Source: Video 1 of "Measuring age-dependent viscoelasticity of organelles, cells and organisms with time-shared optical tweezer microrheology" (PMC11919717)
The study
The authors develop an optical-tweezer method in which one laser beam is shared in time between two traps, to measure the viscous and elastic properties of protein condensates, cells and living animals.

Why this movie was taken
It illustrates the established dual-trap assay, used as a comparison for the new method. There are no cells here: the sample is a protein droplet formed in vitro, according to the text a MEC-2/UNC-89 condensate (the caption says only "protein droplet"). The droplet is sandwiched between two optically trapped microspheres coated with polyethylene glycol, one on each side. In this type of assay one microsphere is active (driven by its trap) and the other is passive; force and displacement are recorded. The view is a single greyscale transmitted-light panel without fluorescent markers. Scale bar 5 µm. Frame interval, drive frequencies and the age of this droplet are not given; about half of the file's frames are duplicates.

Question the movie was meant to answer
How do the droplet and the two microspheres behave while the traps are operated, and does the droplet's shape or position change?

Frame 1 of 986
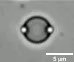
The system is a single condensate, a protein-rich phase that has separated from the surrounding buffer, held between two trapped microspheres. According to the text it contains MEC-2, a stomatin-family protein of *C. elegans* touch receptor neurons, and UNC-89. In other work, UNC-89 binds MEC-2 through its SH3 domain, and MEC-2 condensates mature from fluid toward more solid-like, a change linked to touch sensing. Weak, reversible contacts let molecules rearrange and flow, while longer-lived contacts store elastic energy; interfacial tension pulls the droplet toward a sphere. The assay drives one microsphere and reads how much force and motion the droplet passes to the passive one, so the measured stiffness combines interfacial tension with bulk viscoelasticity.

Here the droplet is about 5 µm across, with a smooth, rounded outline and a uniform interior, as expected for one coherent phase without visible aggregates. Each microsphere sits at the interface, apparently partly embedded, and the outline tapers toward both, making a slightly lemon-shaped droplet. This suggests that the condensate wets the beads despite their polyethylene glycol coating, perhaps with slight outward tension from the traps. One frame cannot separate wetting from stretching, show which microsphere is active, or reveal whether the droplet is fluid or aged.

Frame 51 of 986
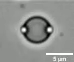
The condensate is now being shortened slightly along the axis between the beads. After holding still for most of the interval, one microsphere moves about 0.1 µm toward the droplet's centre near the end, while the opposite one stays put within what can be resolved. This makes the moving bead the likely active one, driven by its trap, although a single step cannot exclude drift or relaxation of the droplet.

The interface stays attached to the moving bead, and the tapered shoulders follow it inward, so the droplet takes up a roughly 2% change in bead spacing. A droplet of constant volume should widen by only about 1%, and no widening is resolved here. The passive bead may still feel a force, because its trap could hold it to a displacement too small to see. Whether interfacial tension, elastic contacts or viscous flow carries the load cannot be told without the force record and its timing.

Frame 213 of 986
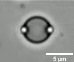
The condensate is being cyclically stretched and shortened between the beads: one microsphere moves out and back by about 0.17 µm peak to peak, roughly 3 to 4% of the bead spacing, in a smooth, approximately sinusoidal cycle lasting about 50 frames. The inward move seen before was one part of this oscillation, which makes this bead the active one. The passive bead follows weakly, by only about 0.02 µm peak to peak, at the same rhythm and mostly ahead of its partner. The droplet therefore passes on a little of the load.

That order carries the biology. If the passive trap is stationary, its bead reports force. A purely elastic droplet would pull hardest when it is longest, whereas a force that peaks earlier, while the bead is still moving, points to viscous loss as protein contacts rearrange. The motion is small, so this remains tentative.

The droplet's body shifts by about 0.03 µm with the active bead, and its shoulders follow in both directions without detaching. At matching phases, the bead spacing and outline are nearly the same as before, so repeated loading has caused no visible slippage.

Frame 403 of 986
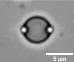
The condensate transmits far more motion to the passive bead when it is loaded faster. After the slow cycles end and a short pause follows, the active bead runs through about five cycles of only 10 frames each. Its stroke looks smaller, about 0.12 µm, though sparse sampling may trim it, while the passive bead now swings by about 0.05 µm: some 40% of its partner's motion, against about a tenth during slow driving. It still tends to move ahead of the active bead.

This suits a droplet dominated by viscous loss on these timescales, because viscous force grows with speed. In other work, MEC-2 condensates behave as Maxwell-like materials that dissipate slow loads and transmit fast ones (PMC10635833). Without trap position and force, the moduli cannot be derived.

A brief burst too fast to follow comes next, and then both beads come nearly to rest close to the middle position, with only small jitter. The same group's earlier assay used sinusoids of rising frequency (PMC10635833), so still faster drives may be hidden here. The quiet end therefore does not indicate stiffening. Bead spacing and attachment match the earlier state.

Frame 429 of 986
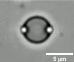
The condensate is shortened by a quick step and pushes the passive bead before giving way. Early in the interval, the active bead moves about 0.1 µm toward the droplet's centre within a few frames. The passive bead is pushed outward by about 0.04 µm at the same time, then returns most of the way within about six frames. Bead spacing falls by about 2%, and the shoulders beside the active bead follow it without detaching. No matching change in droplet width is resolved.

This is stress relaxation made visible, if the passive trap is stationary. The droplet first resists the fast deformation and passes the push across, then yields as material rearranges and lets the passive trap pull its bead home. A purely elastic droplet would keep the passive bead displaced. Rearranging protein contacts in a viscoelastic fluid would do this, but so would simple viscous flow.

The active bead creeps inward by another 0.01 to 0.02 µm and then holds, as expected if the load on it fades too. The stretch-free hold that follows shows no further flow; interfacial tension and the traps probably set the resting shape.

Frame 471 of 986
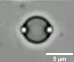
The condensate is stretched and then shortened again in quick steps, and at each one it drags the passive bead along before letting it go. The active bead jumps outward, approaches its new position over roughly 10 to 15 frames for a total of about 0.18 µm, 3 to 4% of the bead spacing, then is brought back in the same way. The passive bead is drawn inward by about 0.06 µm at the stretch and pushed outward by about 0.09 µm at the release. Both times it returns most of the way within several frames.

The short state reported last time was thus one half of a reversible, step-like cycle. The repeated kick and return, in opposite directions for stretch and release, argues against drift or chance.

The active bead's slow approach mirrors the passive bead's return: while the droplet carries a high load, neither bead sits at its trap centre, and both settle as the load relaxes. This fits a fluid-like condensate, viscous or viscoelastic, but no relaxation time in seconds can be given. The shoulders beside the active bead follow both moves without detaching, and no change in droplet width is resolved.

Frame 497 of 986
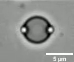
The condensate is pulled longer again, passing the pull to the passive bead and then relaxing. The active bead holds briefly, then moves outward by about 0.18 µm early in the interval, nearly 4% of the bead spacing. The passive bead is drawn inward by about 0.06 µm at the jump and drifts back over roughly the next eight frames, ending within about 0.01 µm of where it began.

The droplet's body shifts by about 0.04 µm with the pull, and the rest of the visible strain is beside the active bead, which stands further out with a sharper notch where the outline meets it. The interface is probably bending into a steeper meniscus there, so interfacial tension near the contact line may carry part of the restoring force. A small optical contribution to the notch is possible.

Attachment holds and width is unchanged. The return of the passive bead shows that most of the transmitted load fades during the hold. A small remainder, close to the resolution limit, may persist, from interfacial tension or longer-lived protein contacts.

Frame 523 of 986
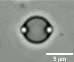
The condensate shortens again as the active bead is brought back, and it pushes the passive bead outward before yielding. After a brief hold, the active bead moves inward by about 0.14 to 0.15 µm in one quick step, then edges further in, for a total of roughly 0.2 µm, or 4% of the bead spacing. The passive bead is displaced outward by about 0.05 µm at the step and returns within about six frames.

The notch beside the active bead disappears, and the outline again runs smoothly from shoulder to bead. This supports the idea of a steeper meniscus when stretched, with the interface recovering without visible detachment.

The late inward drift outlasts the passive bead's return and carries the active bead about 0.02 to 0.04 µm deeper than in the previous short state. Fading load inside the droplet therefore does not fully explain it. Slow wetting of the bead, so that it sinks further into the droplet, or a shift of the trap could do so, although the bead's image also becomes slightly lopsided. Trap-position and force records would be needed to decide.

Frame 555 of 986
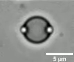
The condensate goes through another full stretch and is then caught just as it is released. After a brief hold in the short state, the active bead moves outward by about 0.17 µm, roughly 3% of the bead spacing, and the passive bead is drawn inward by about 0.05 µm with it. During the hold the passive bead drifts back most of the way, so the droplet lengthens while the transmitted pull fades, as in the earlier steps.

At the end the active bead snaps back most of the way, and the passive bead sits 0.04 to 0.05 µm further out. Both beads have moved the same way, which is the push of the release before it has relaxed, so the active bead's few hundredths of a micrometre short of its start are not yet residual strain.

The active bead barely creeps on the stretched plateau, and it reaches about 0.03 µm less far than in the previous stretch. With the deeper short state seen before, this suggests that the whole cycle has shifted slightly inward, perhaps because the bead has settled deeper into the droplet or because the trap's midpoint moved. Droplet width and attachment are unchanged.

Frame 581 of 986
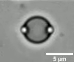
The condensate relaxes after its release and is then stretched again at the very end of the interval. The passive bead, still pushed outward at first, returns by about 0.03 µm within several frames while the active bead creeps inward by about 0.04 µm. The two beads settle together, as expected when the load between them fades.

After the hold, the active bead jumps outward by about 0.14 µm, and the passive bead is drawn 0.08 µm or more toward the droplet's centre at the first moment, one of the largest kicks so far. It has already fallen back to about 0.04 µm by the end. The droplet's outline shifts the same way, so at first the condensate is carried along more than it is lengthened.

Resistance that is greatest during the fast move and drops within a few frames points to viscous or viscoelastic dissipation, with protein contacts rearranging or material flowing around the beads. It is less easily explained by a slowly settling active trap, which would not make the passive bead overshoot and return. Attachment and droplet width are unchanged.

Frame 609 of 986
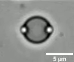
The condensate lets go of most of its load during the stretched hold and then takes a new one as it is shortened. While held long, the passive bead drifts outward by about 0.02 µm and the active bead creeps outward by about 0.04 µm, so the droplet goes on lengthening slowly after the jump. The movement then levels off, with the passive bead still about 0.02 µm drawn in.

Late in the interval the active bead jumps back by about 0.17 µm. The passive bead is pushed outward by about 0.05 µm, and the droplet's outline shifts the same way; within a few frames the passive bead is already returning. Bead spacing therefore falls in two stages: about 0.1 µm at the jump and then more as the passive bead recovers, reaching nearly 3%.

An instantaneous strain thus understates how far the droplet finally deforms. The slow second stage suits protein contacts that rearrange under load, or viscous flow limited by the traps. The small displacement left on the stretched plateau could be carried by interfacial tension or longer-lived contacts. The notch beside the active bead softens on return, and attachment and width are unchanged.

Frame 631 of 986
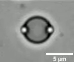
The condensate is stretched again and drags the passive bead, repeating in the opposite direction what the last shortening showed. During the short hold the passive bead first finishes its return, by about 0.02 µm, while the active bead creeps in by only about 0.01 µm and levels off. Near the end the active bead jumps outward by about 0.15 µm. The passive bead is drawn in by about 0.045 µm and is starting to fall back, and the droplet's outline shifts by a similar amount, so the droplet is partly carried along and partly lengthened.

If the passive trap is stationary, it and the droplet share one load in series. Just after the jump the droplet's extension is only two to three times the passive bead's displacement, so its apparent stiffness at that moment is a sizeable fraction of the trap's. This is a short-time value: after earlier steps the passive bead gave back more than half of its displacement during the hold, so the resting stiffness is much lower. Such dependence on time is what separates a relaxing condensate from an elastic one.

The shoulder beside the active bead sharpens again on stretching, without detachment.

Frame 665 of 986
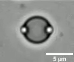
The condensate is released again after a long stretched hold. Early in the hold the active bead creeps outward by about 0.03 µm and levels off, continuing the direction of the preceding step, while the passive bead drifts back outward by about 0.01 µm, completing a fall to roughly half of its kick. Late in the interval the active bead moves inward by about 0.17 µm in one quick step. The passive bead is pushed outward by about 0.05 µm and returns within several frames. Bead spacing falls by a little over 2%, and attachment and droplet width are unchanged.

The passive bead's resting places offer another clue. It sits about 0.02 µm further in when the droplet is held long than when it is held short, and this difference no longer fades once the plateau is reached. Part of the load therefore probably persists, about a tenth of the active bead's stroke, while the larger part relaxes. Interfacial tension can sustain such a static load in a liquid droplet, and long-lived protein contacts could add to it. The persistent part alone therefore does not show a solid network.

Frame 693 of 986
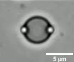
The condensate is stretched again, with the same drag and return of the passive bead. After a short hold, the active bead moves outward by about 0.18 µm in a quick rise that passes through intermediate positions, then settles. The passive bead is drawn in by about 0.05 µm during the rise, stays there for a moment, and falls back to about 0.015 to 0.02 µm within several frames. Bead spacing grows by a little over 3%, much of it as the passive bead recovers.

The repeatability is informative. Each quick stretch gives a kick of about 0.05 to 0.09 µm, and each is followed by a partial return, so the droplet resists fast extension and then relaxes. An elastic solid would hold the passive bead out, and an inviscid liquid would scarcely move it. A viscous or viscoelastic fluid with an interfacial tension fits, although the two cannot be separated without the force trace.

The active bead stands further out with sharper shoulders while the droplet keeps its width, as expected for a steepened meniscus. The droplet's body also shifts slightly toward the active side.

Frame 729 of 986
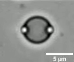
The condensate goes through another release and is then caught in the first moment of the next stretch, moving almost as a unit. After holding stretched briefly, the active bead moves inward by about 0.18 µm, most of it quickly and the last few hundredths of a micrometre as slow creep. The passive bead is pushed outward by about 0.06 µm and returns over about ten frames, then stays still for the rest of the short hold.

At the end the active bead is about 0.11 µm back outward, and the passive bead has been drawn toward the droplet by about 0.07 µm, so bead spacing is less than 0.05 µm longer than in the short state. The droplet passes on more than half of the motion at this instant.

This is the stage that slower sampling of earlier steps mostly missed: during fast loading, protein contacts have little time to rearrange and viscous resistance is high, so the condensate drags the passive bead before lengthening. From the previous steps, the passive bead should now drift back while the active one completes its stroke.

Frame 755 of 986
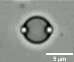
The condensate first drags the passive bead along, then lets it return as the droplet lengthens. The passive bead falls back from about 0.07 µm to 0.02 µm, fast at first and then slowing, while the active bead moves about 0.05 µm further out. Both then hold, with bead spacing up by 2 to 3%. If the passive trap is stationary, about two thirds of the transmitted pull fades, and the remaining displacement persists through the hold, as on earlier stretched plateaus.

At the end the active bead snaps inward by about 0.16 µm, and the passive bead is kicked outward by about 0.07 µm, recovering almost fully within a couple of frames. Stretch and release therefore mirror each other, as expected for a droplet deformed within its reversible range.

A quick decay onto a plateau is what a relaxing fluid with interfacial tension would give. Rearranging protein contacts could supply a Maxwell-like relaxation, but plain viscous flow between two trapped beads would look similar. Without a frame interval, no relaxation time in seconds can be given. Attachment and droplet width are unchanged.

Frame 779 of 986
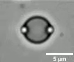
The condensate is stretched again and passes part of the fast pull to the passive bead, repeating the first half of the drag-then-return sequence. After holding short for nearly the whole interval, the active bead jumps outward by about 0.15 µm at the end. The passive bead is drawn about 0.05 µm toward the droplet, whose outline shifts the same way. Bead spacing therefore grows by only about 0.1 µm, or 2%, at this moment.

The kick matches those at the previous steps in size and direction, so the droplet's short-time resistance has not changed visibly with repeated loading. If the condensate were stiffening during the recording, or losing its grip on the beads, the transmitted kick should change steadily, and no such trend stands out here. Slow maturation beyond the length of this movie remains possible.

During the short hold, the active bead creeps inward by 0.02 to 0.03 µm and the passive bead stays still, its return from the last release already complete. The inward creep may thus reflect slow settling of the interface around the active bead, or of its trap, as much as fading load. Droplet width and attachment are unchanged.

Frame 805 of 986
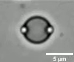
The condensate relaxes during its stretched hold and is then released, but only by about half a stroke. During the hold the passive bead drifts back from about 0.045 µm to 0.02 µm, and the active bead creeps outward by about 0.02 to 0.03 µm. The drag-then-return sequence is thus repeated, with a small displacement of the passive bead again persisting on the plateau. Most of the transmitted pull fades, while interfacial tension or long-lived protein contacts could hold the rest.

Late in the interval the active bead moves inward by only about 0.07 to 0.08 µm. The passive bead is kicked outward by about 0.05 µm at first and has largely returned by the end, and the droplet's outline shifts slightly the same way. Bead spacing falls by about 1%.

Because the passive bead has already recovered, the release does not look like a full step caught halfway. A half-size trap step, ending near the middle of the cycle, fits better. Its kick is nevertheless about as large as some full releases gave, so kick size sampled in single frames is only a rough measure of force. Droplet width and attachment are unchanged.

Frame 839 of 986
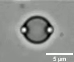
The condensate settles near the middle of its cycle after the half-size release and then holds. The active bead creeps inward by about 0.02 µm, mostly early in the interval, then levels off about 0.08 µm outside its short position. The passive bead moves about 0.01 µm toward the droplet and stops, finishing the return from its kick. No second half of the stroke follows, so the trap probably stepped back to its midpoint.

The two small movements draw the beads together, as they did after earlier releases while the load between them faded. Gradual rearrangement of protein contacts, viscous flow or the interface settling around the beads could all contribute, and a slowly settling trap could explain the active bead's share.

The passive bead now rests between its places on the long and short plateaus, which fits a bead that senses how far the droplet is held from its preferred length. Attachment, shoulders and droplet width stay unchanged, so the hold causes no visible spreading over the beads.

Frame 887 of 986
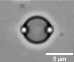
The condensate stays near the middle of its cycle with no resolvable change: neither microsphere moves, and the bead spacing, shoulders, droplet width and uniform interior all stay the same. With the previous interval, this makes a hold of about 80 frames, roughly three times the recent half-cycles. The regular stretching has therefore paused, slowed, or become too small or too fast for these frames to catch.

The inward creep after the last release has clearly levelled off, so whatever caused it was limited in extent rather than continuing flow. The droplet probably rests where trap forces, interfacial tension and its grip on the beads balance. A liquid at equilibrium and a more solid-like network would look alike here. Protein contacts could still be exchanging, or residual stress fading, without moving the outline. The passive bead stays still too: its returns after the earlier steps took only several frames, so any visible relaxation should be long finished.

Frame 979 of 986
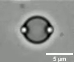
The condensate remains at rest near the middle of its cycle, with no resolvable change in bead positions or interior. The hold now spans about 170 frames, so a modest slowing of the drive no longer explains it well. The active trap has probably stopped, although a drive too small or too fast to resolve would look the same.

The droplet's lemon shape looks like a mechanical balance between interfacial tension, wetting of the beads and the trap forces. A fluid condensate could keep this shape indefinitely, so stillness is not evidence of a solid or aged network.

Across the movie, each imposed strain of a few percent was largely reversible, but the rest state has shifted slightly. Compared with the start, the beads sit about 0.06 to 0.1 µm closer together and the droplet is about 0.1 µm wider, roughly 2% each. Further wetting of the beads could do this; a moved trap midpoint and a slow focus change could too.

The repeated kick and return of the passive bead shows that the droplet transmits fast loads and relaxes most of them. Elastic and viscous parts still need the force record.

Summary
A protein-rich condensate bridges two microspheres and deforms when a trap moves the active one. It passes fast loads to the passive bead and then relaxes most of them. After a short rest, the condensate undergoes five smooth stretch-and-shorten cycles, each about 50 frames long (to about frame 285), then about five cycles of 10 frames (297–347). A burst too fast to follow comes next (about 355–367), and the beads stay near the middle position until about 404, perhaps hiding still faster drives. Step-like cycles of about 50 frames follow until about 803, each moving the active bead 0.17–0.19 µm. The last step is a half stroke, after which everything rests near the midpoint. Sinusoids of rising frequency and step indentations match the same group's earlier assay (PMC10635833). Time in seconds is unknown.

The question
The movie answers this largely. The active bead moves the condensate back and forth, and the passive bead responds. In slow cycles it moves only about 0.02 µm, a tenth of its partner's motion; in the tenfold-frame cycles (297–347) it moves about 0.05 µm, some 40%. At all 17 steps (405–803) it is first carried the same way as the active bead by 0.04–0.09 µm, then returns to about 0.02 µm or less within some 10 frames. The droplet's body shifts by about 0.04 µm with each step, and its outline sharpens beside the active bead when stretched (497), smoothing on release (523). There is no detachment or visible damage, and no width change within cycles. A small lasting change does build up: by the end the beads rest 0.06–0.1 µm closer together than at the start and the droplet measures about 0.1 µm wider, though focus or trap position could contribute. Elastic and viscous moduli cannot be derived without force, trap position and timing.

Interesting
First, the condensate relaxes stress visibly. The passive bead's kick and return, its larger motion under faster driving and its tendency to move ahead of the active bead all point to a strongly dissipative, fluid-like droplet. In other work MEC-2 condensates likewise dissipate slow loads and transmit fast ones, and MEC-2/UNC-89 condensates become more elastic after 24 h (PMC10635833). Confidence is high for the kick and return, moderate for dissipation, and low for telling viscoelastic from plain viscous flow. Force traces against trap position, in young and aged droplets and with an elastic bead as control, would test it.

Second, about 0.02 µm of passive-bead displacement persists between stretched and shortened plateaus. Interfacial tension or long-lived protein contacts could hold this load. Confidence is moderate. Longer holds and several droplet sizes would separate them, because the two contributions scale differently with size.

Third, the condensate kept its grip on polyethylene-glycol-coated beads, and around frames 505–545 the active bead's whole cycle moved about 0.03 µm inward. The bead may have settled deeper as the droplet wetted it, or the trap's midpoint may have moved. Confidence is high for attachment, moderate for the shift and low for its cause. Fluorescently labelled protein, confocal imaging and recorded trap positions would test it.

